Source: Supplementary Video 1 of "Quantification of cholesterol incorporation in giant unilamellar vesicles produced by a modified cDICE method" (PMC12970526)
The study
The authors make giant unilamellar vesicles (GUVs; cell-free, cell-sized lipid membranes) by an emulsion method, eDICE, then deliver cholesterol from outside using methyl-β-cyclodextrin–cholesterol complexes (MβCD–CL), and follow the membrane with environment-sensitive dyes.

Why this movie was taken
To follow a single GUV made from a binary lipid mixture while it is exposed to 100 µM cholesterol (as MβCD–CL) in the outer medium at room temperature. The starting lipids are DOPC:DMPC (60:40) according to the article; the supplementary legend says DOPC:DPPC, so the second lipid is uncertain. The membrane is labelled with Flipper-TR (orange), a dye sensitive to lipid packing; the movie shows its fluorescence intensity, not its lifetime. Single confocal view at the equatorial plane, so the membrane appears as a ring. Excitation 488 nm, emission from 575 nm to about 625–635 nm. The printed clock runs from 0.0 to 382.8 s; 0 s is the start of imaging, about 15 min after MβCD–CL was added. Scale bar 10 µm.

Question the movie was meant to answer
How, if at all, does the membrane of this vesicle change over time in the presence of externally supplied cholesterol?

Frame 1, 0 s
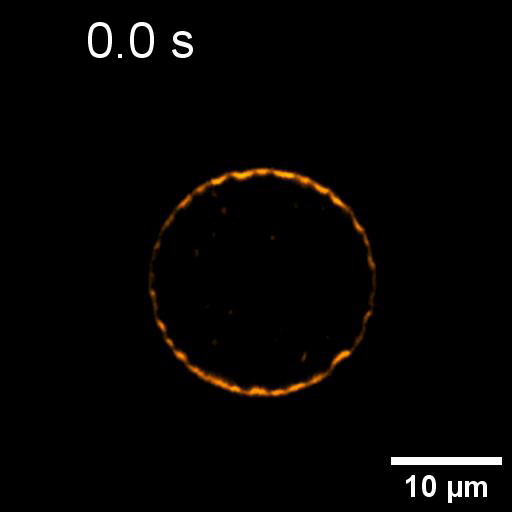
This is a cell-free membrane: one giant vesicle about 20 µm across, a lipid bilayer enclosing an aqueous lumen, with no cytoskeleton or proteins to shape it. Its shape depends on membrane area relative to enclosed volume, on bending stiffness, and on any area mismatch between the two leaflets. Outside, MβCD carries cholesterol in its hydrophobic cavity and can hand it to the outer leaflet. From other work, cholesterol then flips rapidly between leaflets, orders and condenses fluid lipid chains, and adds net area; cyclodextrin can also extract lipid. The experiment asks how this exchange remodels the membrane.

After about 15 min of exposure, the membrane already looks like a mosaic: about a dozen bright flecks, each roughly 1 µm long, alternate with dimmer stretches, and the flecks coincide with the shallow inward dents that scallop the contour. Brightness and dents going together suggests small, tightly packed lipid domains lying flatter than the membrane between them, which needs a little spare area. Local folds would look similar, and without a pre-addition frame cholesterol cannot be named as the cause. On top of this, flecks on two opposite arcs are brighter than those on the flanks between, probably because polarised light excites oriented dye unequally around the ring. Faint specks in the lumen may be small vesicles or lipid aggregates.

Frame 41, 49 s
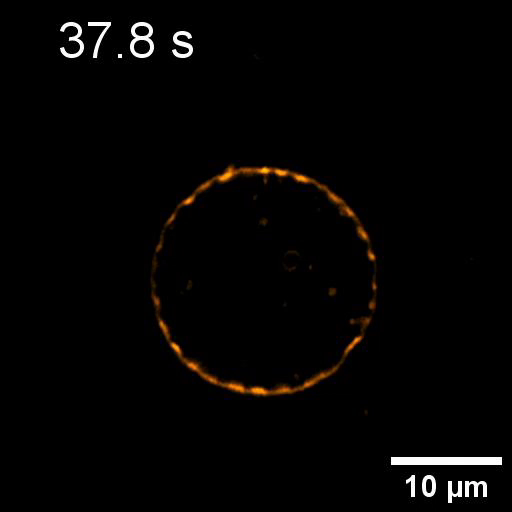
The vesicle keeps its size, about 20 µm, while small bright patches rearrange within the membrane: the short dents lose their arrangement within about 5 s, as expected for micrometre-scale patches moving in a fluid bilayer and through the section. One larger patch, about 3 µm long, lies flat or slightly indented on the lower left flank from about 8 to 25 s and has left the section by 28 s, apart from a brief return near 34 s. Its length, flatness and brightness fit a larger, stiffer lipid domain drifting through the plane; a fold is possible but would not by itself explain why the same site refills.

By 37.8 s, a thin stub with a slightly swollen tip reaches about 1.5 µm into the lumen from the lower right flank, with a shorter one at the top. A small outward bump beside the top recurs in several frames, so it is probably a tethered bud or attached lipid. A faint ring about 1.5 µm wide in the lumen is probably a small vesicle. None of these is seen forming.

Inward stubs suggest that some excess area can bend toward the lumen. Cyclodextrin removing outer-leaflet lipid could favour this, as could differences between the inner and outer solutions; cholesterol's role remains unproven. The lumen specks change position between frames, so they are mobile.

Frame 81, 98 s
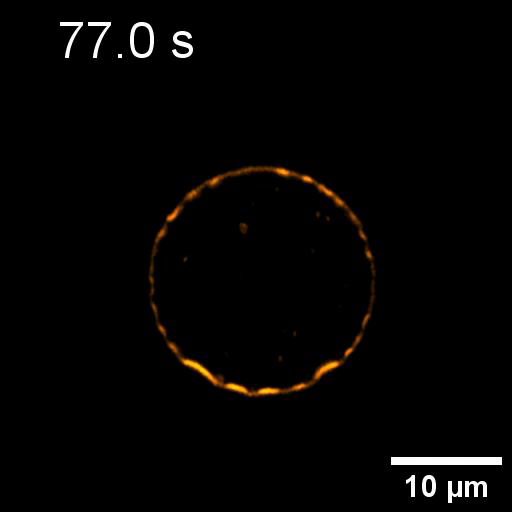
Part of the membrane now holds a distinct state: the lower left patch is back from about 39 s and stays bright, flat or slightly indented, and about 3 µm long through 77.0 s. Its return to nearly the same place and its persistence for more than 30 s make it a body of membrane with its own properties, not a passing fold. A similar inward-bowed patch appears on the lower right flank at 63.0 s, weakens at 68.6 s and is clear again at 77.0 s.

Both patches outshine neighbouring membrane of similar orientation, so polarised excitation alone cannot explain them. They could be stiffer, more ordered lipid patches, where flipper dyes are known to flatten and fluoresce more strongly (PMC6333237), or extra membrane pressed against the bilayer. Intensity alone cannot separate these, and patches may drift through the focal plane.

The rest of the contour keeps rearranging its small dents, and overall size holds. The inward stubs are no longer visible, though the outward bump near the top shows again at 54.6 s; a small ring reappears elsewhere at 58.8 and 70.0 s and leaves the plane between, probably a freely moving vesicle inside the lumen.

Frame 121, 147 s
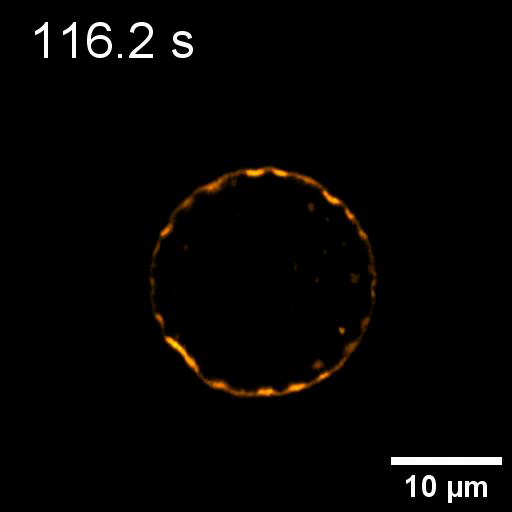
The vesicle's bright patches behave as discrete bodies carried in a fluid membrane. The lower left patch is absent from the section from about 87 to 97 s, returns at 98.0 s about as long as before, and by 116.2 s sits 2 to 3 µm further up the flank. The lower right patch persists to about 100 s, then weakens and is gone by 116.2 s. A third, about 2 µm long and also bowed inward, occupies the upper left membrane from about 88 to 102 s. Such patches probably drift along the membrane and in and out of the plane, perhaps helped by slow vesicle rotation.

The short dents keep the same coupling: wherever membrane is brighter it sits further in, so packing and shape vary together. That fits ordered domains that flatten or dimple. In other vesicles, bulging fluid domains repel each other, and rigid DPPC-rich plates lie nearly flat and do not coalesce (PMC11358708); either would keep patches apart. Folds or attached lipid remain possible.

Knobs appear on the inner face near the bottom at 96.6 and 107.8 s, but no detachment is visible. Overall size holds, with no trend attributable to cholesterol.

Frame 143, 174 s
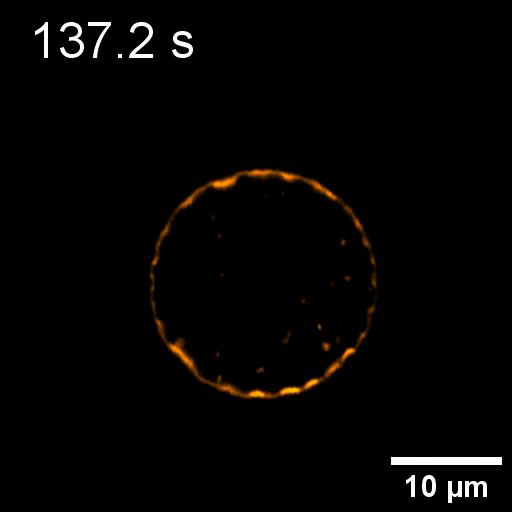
The vesicle's membrane keeps reorganising on two timescales. The short bright dents reshuffle between frames a few seconds apart, while the large lower left patch, about 4 µm long, stays on the same flank for all 21 s, flat or bowed slightly inward. If these are ordered domains, size could explain the difference: small ones diffuse about a micrometre or more in a few seconds, while larger ones meet more viscous drag and may be hemmed in by neighbours. This patch's stability weakens my suggestion of whole-vesicle rotation, which should carry all patches together.

The dents remain numerous and separate, with no clear merging, so they are not visibly coarsening. The large patch is dimmer at 137.2 s, with a small knob on its inner face, but one frame cannot show a loss of packing or budding.

In the lumen, a bright particle sits against the lower right membrane at 119.0 s and has left that spot by 121.8 s. It was probably a drifting vesicle or aggregate. More specks are in plane at 137.2 s, but their shedding is not seen. Overall size is unchanged.

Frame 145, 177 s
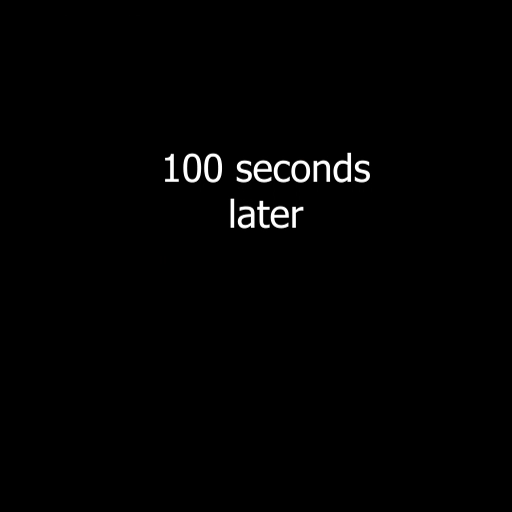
The vesicle is not observed here: a caption announces a jump of about 100 s, so the blank field does not mean that the membrane burst or lost its dye. The last state seen, at 137.2 s, was an intact, nearly round vesicle with many separate bright dents, a larger patch on the lower left flank and mobile lumen specks.

The gap is long for this membrane. Its small dents reshuffle within seconds, and micrometre-sized domains in fluid bilayers typically diffuse several micrometres in 100 s, so individual patches cannot be matched across the break. Only whole-vesicle properties can be compared: size, the number and length of patches, contour roughness and lumen contents. Fewer, longer patches would fit domain merging; a smooth, uniform ring would fit mixing into one phase or loss of folds; more internal membrane would fit inward budding. Cholesterol exchange may continue meanwhile, but any change will have unseen intermediate steps.

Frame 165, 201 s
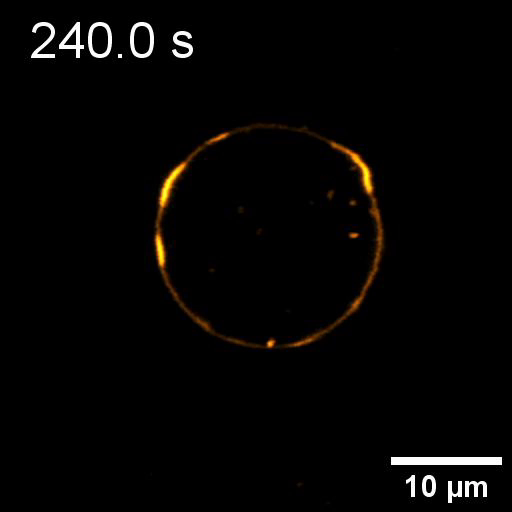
Across the 103 s gap (137.2 to 240.0 s), the membrane has gone from many small, separate patches to a few long ones. Three bright arcs, about 3, 5 and 6 µm long, now lie on the left, upper left and upper right flanks, with only short or faint segments in the dim membrane between. Their fairly sharp ends favour ordered domains that have coarsened by merging, although the merging was unseen and one slice misses most of the surface.

The link between brightness and shape has also flipped: bright patches had been flat or bowed inward, whereas the upper right arc now bulges outward and the rest of the contour is smooth. A rigid plate stays flat, while line tension at its edge makes a large fluid domain bulge, so the patches may have turned from solid-like to liquid as well as merged. Cholesterol uptake could do that, since it converts gel to liquid-ordered domains in DOPC/DPPC (PMC5982195), but ordinary coarsening or an osmotic change could look similar.

The top and bottom of the ring, bright before the gap, are now its dimmest membrane, so the polarisation or viewing geometry probably changed during the break and brightness cannot be compared across it. Diameter is still about 20 µm, so any excess area lost is small or has gone elsewhere.

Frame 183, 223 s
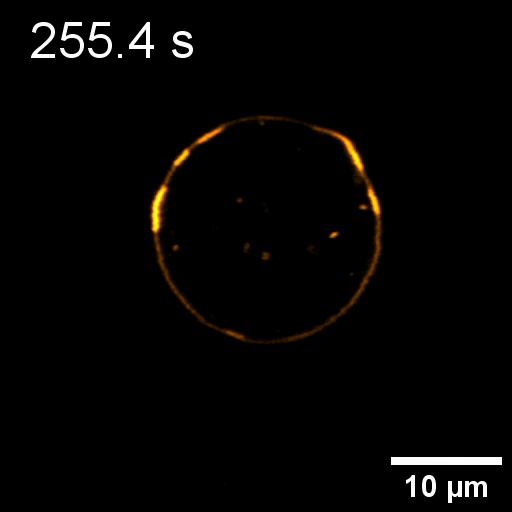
The bright patches now move as lasting bodies, mostly in the same rotational sense around the vesicle. Over 15 s, the upper left arc slides 2 to 3 µm down its flank at nearly constant length, a short segment travels from the top onto the upper left flank, and a patch first clear on the right flank at about 242 s climbs nearly 3 µm toward the upper right arc. Slow vesicle rotation or membrane flow could explain this shared drift, but the upper right arc moves less, so patches also shift relative to one another.

The small arc on the left flank is lost between 244.2 and 248.4 s without its neighbour lengthening, so it left the section or joined a domain outside it. No merging is visible in the plane: two upper left segments approach to about 1 µm but stay separate, while the right flank gap narrows from about 3 to 2 µm. The lower half becomes almost uniformly dim and smooth as faint segments leave the section, probably by drifting out of plane. The upper right arc keeps an angular outward bulge, consistent with line tension at its edge or a different preferred curvature.

The bottom knob is gone by 241.4 s, its fate unseen. Size holds, and mobile lumen vesicles or aggregates remain.

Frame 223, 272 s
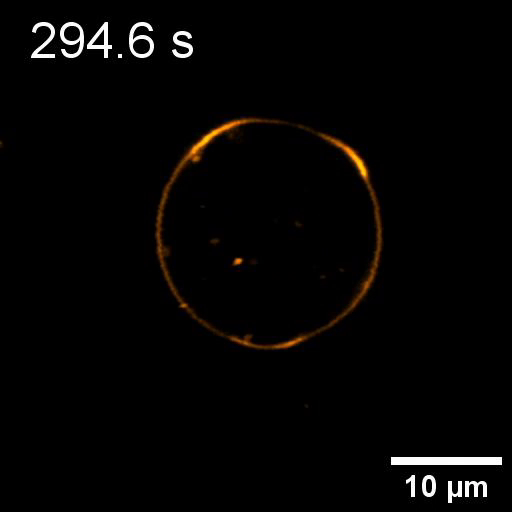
The vesicle's domains keep coarsening, partly in view. The two upper left segments, about 2 and 2.5 µm long and still separate at 255.4 s, are one segment about 3.6 µm long at 258.2 s, close to what two round domains would give by pooling their area, so they probably merged. Larger arcs can be lost in one step: the left arc, over 4 µm long at 280.6 s, is absent at 283.4 s, when a 4 µm upper left arc replaces the small patch at the top and then grows to about 6 µm by 294.6 s. Drift at the patches' usual speed, well under 1 µm per second, is too slow for that, so the left arc may have been pulled into a domain outside the section.

The drift is not steady rotation: the right flank patch drops back by 261.0 s and climbs again, flickering in brightness, until it lies about 2 µm from the upper right arc at 284.8 s and is gone by 287.6 s; the left arc falls, climbs and falls too.

The upper left arc is dimmest when it first appears near the top, where the section's membrane is darkest, and brightens as it lengthens, so there is no sign that the two phases are becoming alike. From 287.6 s a shallow bright cap bulges at the bottom, and the vesicle lengthens slightly, to about 20.4 µm. A blurred body lies against the inner face of the upper left arc.

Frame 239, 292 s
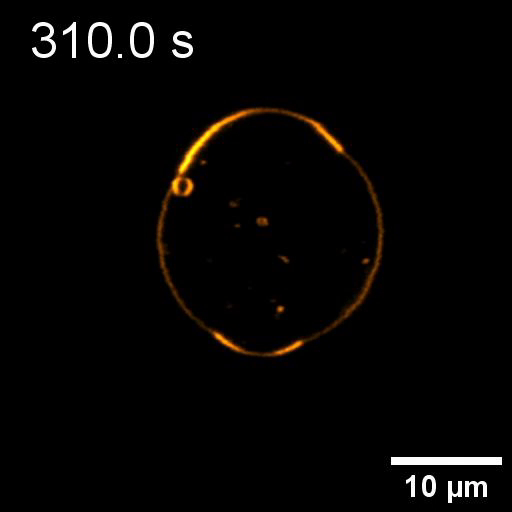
The vesicle reorganises in seconds, and its upper domains appear to coalesce. The upper right domain, still about 4 µm long at 300.2 s, is absent from the section at 303.0 and 304.4 s; by 307.2 s a bright segment is back there, and the pole between it and the upper left arc, previously among the dimmest membrane, is more than twice as bright. Ordered membrane therefore probably now spans the pole as one cap, with its centre dimmed because polarised light excites dye poorly at that orientation. The junction itself was not seen and probably formed outside the plane.

The shape changes at the same moment: the long axis goes from about 20.4 µm at 303.0 s to 20.7 µm at 304.4 s and 22 µm at 307.2 s, while the width stays near 20 µm. The bottom bulge sharpens first, then the top rises. Line tension at the edge of a large merged domain could draw it into a bulging cap using spare area. With little time for water to cross the bilayer, depth out of the plane should shrink, or an already lengthened vesicle has tilted into the section.

A sharp ring about 1.8 µm wide appears beside the lower end of the upper left arc at 310.0 s, where a blurred body lay at 304.4 and 308.6 s. It could be a bud or a docked lumen vesicle coming into focus; its formation is unseen.

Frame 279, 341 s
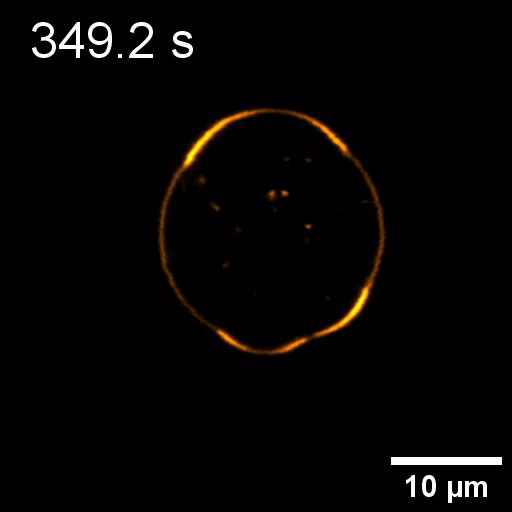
The vesicle has settled into a lobed shape, with outward bulges matching its bright domains. It keeps its roughly 22 by 20 µm outline for 39 s, and the top and bottom patch edges barely move. Meanwhile a faint lower right segment brightens gradually from about 320 s, reaching about 8 µm long, including its fading end, and bowing outward by 349.2 s, with an inward notch between it and the bottom bulge. Its slow sharpening suggests a domain drifting into the plane, though rising lipid order cannot be excluded.

The top and bottom bulges have sharp outer ends but fade gradually toward their centres, as a single domain would when polarised light excites its centre poorly. Line tension at domain edges, together with spare area, makes each domain bulge and pinches the boundaries into notches. The notch also keeps the two lower domains apart for many seconds although they almost touch, as expected if bending the narrow strip between two bulging domains opposes their merging.

The small ring moves along the membrane: it slides about 3 µm away from the upper left domain edge by 319.8 s, goes out of focus, is sharp beside the edge again at 332.4 s, then blurs and is no longer distinct by 342 s. It is therefore held close to the membrane but free to move, like a docked vesicle or a mobile tethered bud.

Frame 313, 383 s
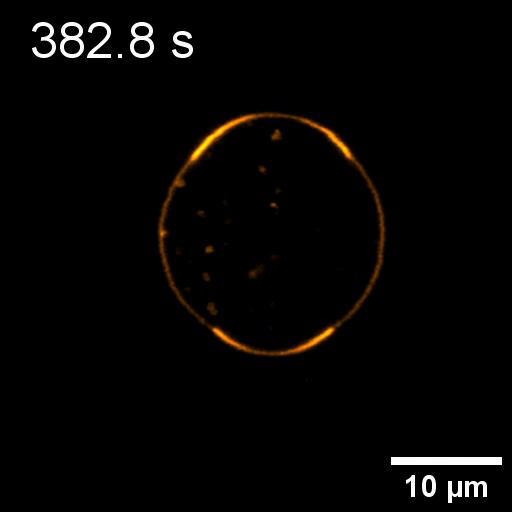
Two ordered domains coalesce in the lower membrane, the clearest merging seen in this movie. At 349.2 s the bottom and lower right domains are separated by a thin, notched neck, which narrows by 357.6 s. At 359.0 s bright membrane spans it and the notch has shallowed, and by 361.8 s one smooth outward bulge remains: once bridged, the two round up within about 3 s. The merged domain then slides along the membrane until it forms a symmetric cap by about 377 s. Line tension probably drives this, since one rounded domain has less boundary than two. The final arc, about 12 µm, matches what round domains about 9 and 8 µm across would give by pooling their area, though one slice cannot exclude drift out of plane. Such rapid rounding is liquid behaviour; gel plates keep their shape and do not coalesce (PMC11358708).

The small ring is sharp again from 352.0 to 359.0 s, overlapping the edge of the upper left domain, blurs at 361.8 s and is then gone. Its repeated returns favour a tethered bud or docked vesicle over a passing one.

The vesicle stays about 22 by 20 µm, ending in this section with two large opposing caps separated by dim, smooth membrane. It has coarsened without becoming uniform, but cholesterol's role is untested without an untreated vesicle.

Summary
A giant vesicle's shape and lateral organisation depend on lipid phase balance, line tension at domain edges, bending stiffness and spare area. From other work, MβCD can deliver cholesterol to the outer leaflet, where it flips rapidly across, orders fluid chains and shifts which phases coexist.

From 0 to 137 s, this vesicle, about 20 µm across, is already a mosaic: about 13 bright, inward-dented patches around the section, most about 1 µm long, reshuffle within seconds, while a few longer flat patches drift or persist on the lower flanks. After an unseen 103 s gap, at 240 s, it carries fewer, longer patches in smoother membrane, some bulging outward. These drift fitfully and keep merging: two upper left segments join at about 257 s, and upper domains probably become one cap between 300 and 307 s, as the vesicle lengthens to roughly 22 by 20 µm. At 359 to 362 s two lower domains fuse and round up, settling into a symmetric cap by 377 s. It ends with two opposing caps, coarsened but not uniform.

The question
Partly. The membrane changes from many small, dented patches (0 to 137.2 s) to a few long, smooth or outward-bulging ones (240.0 to 382.8 s) and elongates modestly at 304 to 307 s. Frames at 116.2, 240.0 and 382.8 s show the contrast, and 349.2 to 361.8 s show the best merging. Coarsening of phase-separated domains fits best, but its main step falls in the gap and one slice misses most of the surface.

The movie does not show that cholesterol caused this. Imaging began after about 15 min of exposure, with no untreated vesicle or cyclodextrin-only control, and intensity cannot measure packing or cholesterol content.

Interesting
1. The domains may have changed from solid to liquid. Early patches are flat or indented and do not visibly merge, like the rigid, non-coalescing plates of cholesterol-free DOPC/DPPC 60:40 (PMC11358708). Late ones bulge outward and round up within about 3 s of touching, which is liquid behaviour. In DOPC/DPPC, about 10% cholesterol turns irregular gel domains into round liquid-ordered ones (PMC5982195), so uptake could explain the switch if the second lipid is DPPC. Fairly sure the late domains are liquid, unsure about the early ones and the cause. Test: photobleaching recovery within domains before and after loaded MβCD.

2. Notched domains lie almost touching for more than 10 s before fusing, then fuse at once. Bending of the strip between bulging domains may be the barrier. Speculative. Test: uninterrupted three-dimensional imaging while setting tension with a micropipette or osmolarity.

3. Early on, membrane at the top and bottom outshines the flanks; after the gap those poles are dim. Within the later clip, the top pole more than doubles in brightness when the upper arcs join, which supports one domain dimmed at its centre by polarised excitation. The reversal itself suggests that imaging geometry changed in the gap, so brightness should not be compared across it. Fairly sure of the reversal, unsure why. Test: rotate the polarisation and map Flipper-TR lifetime.

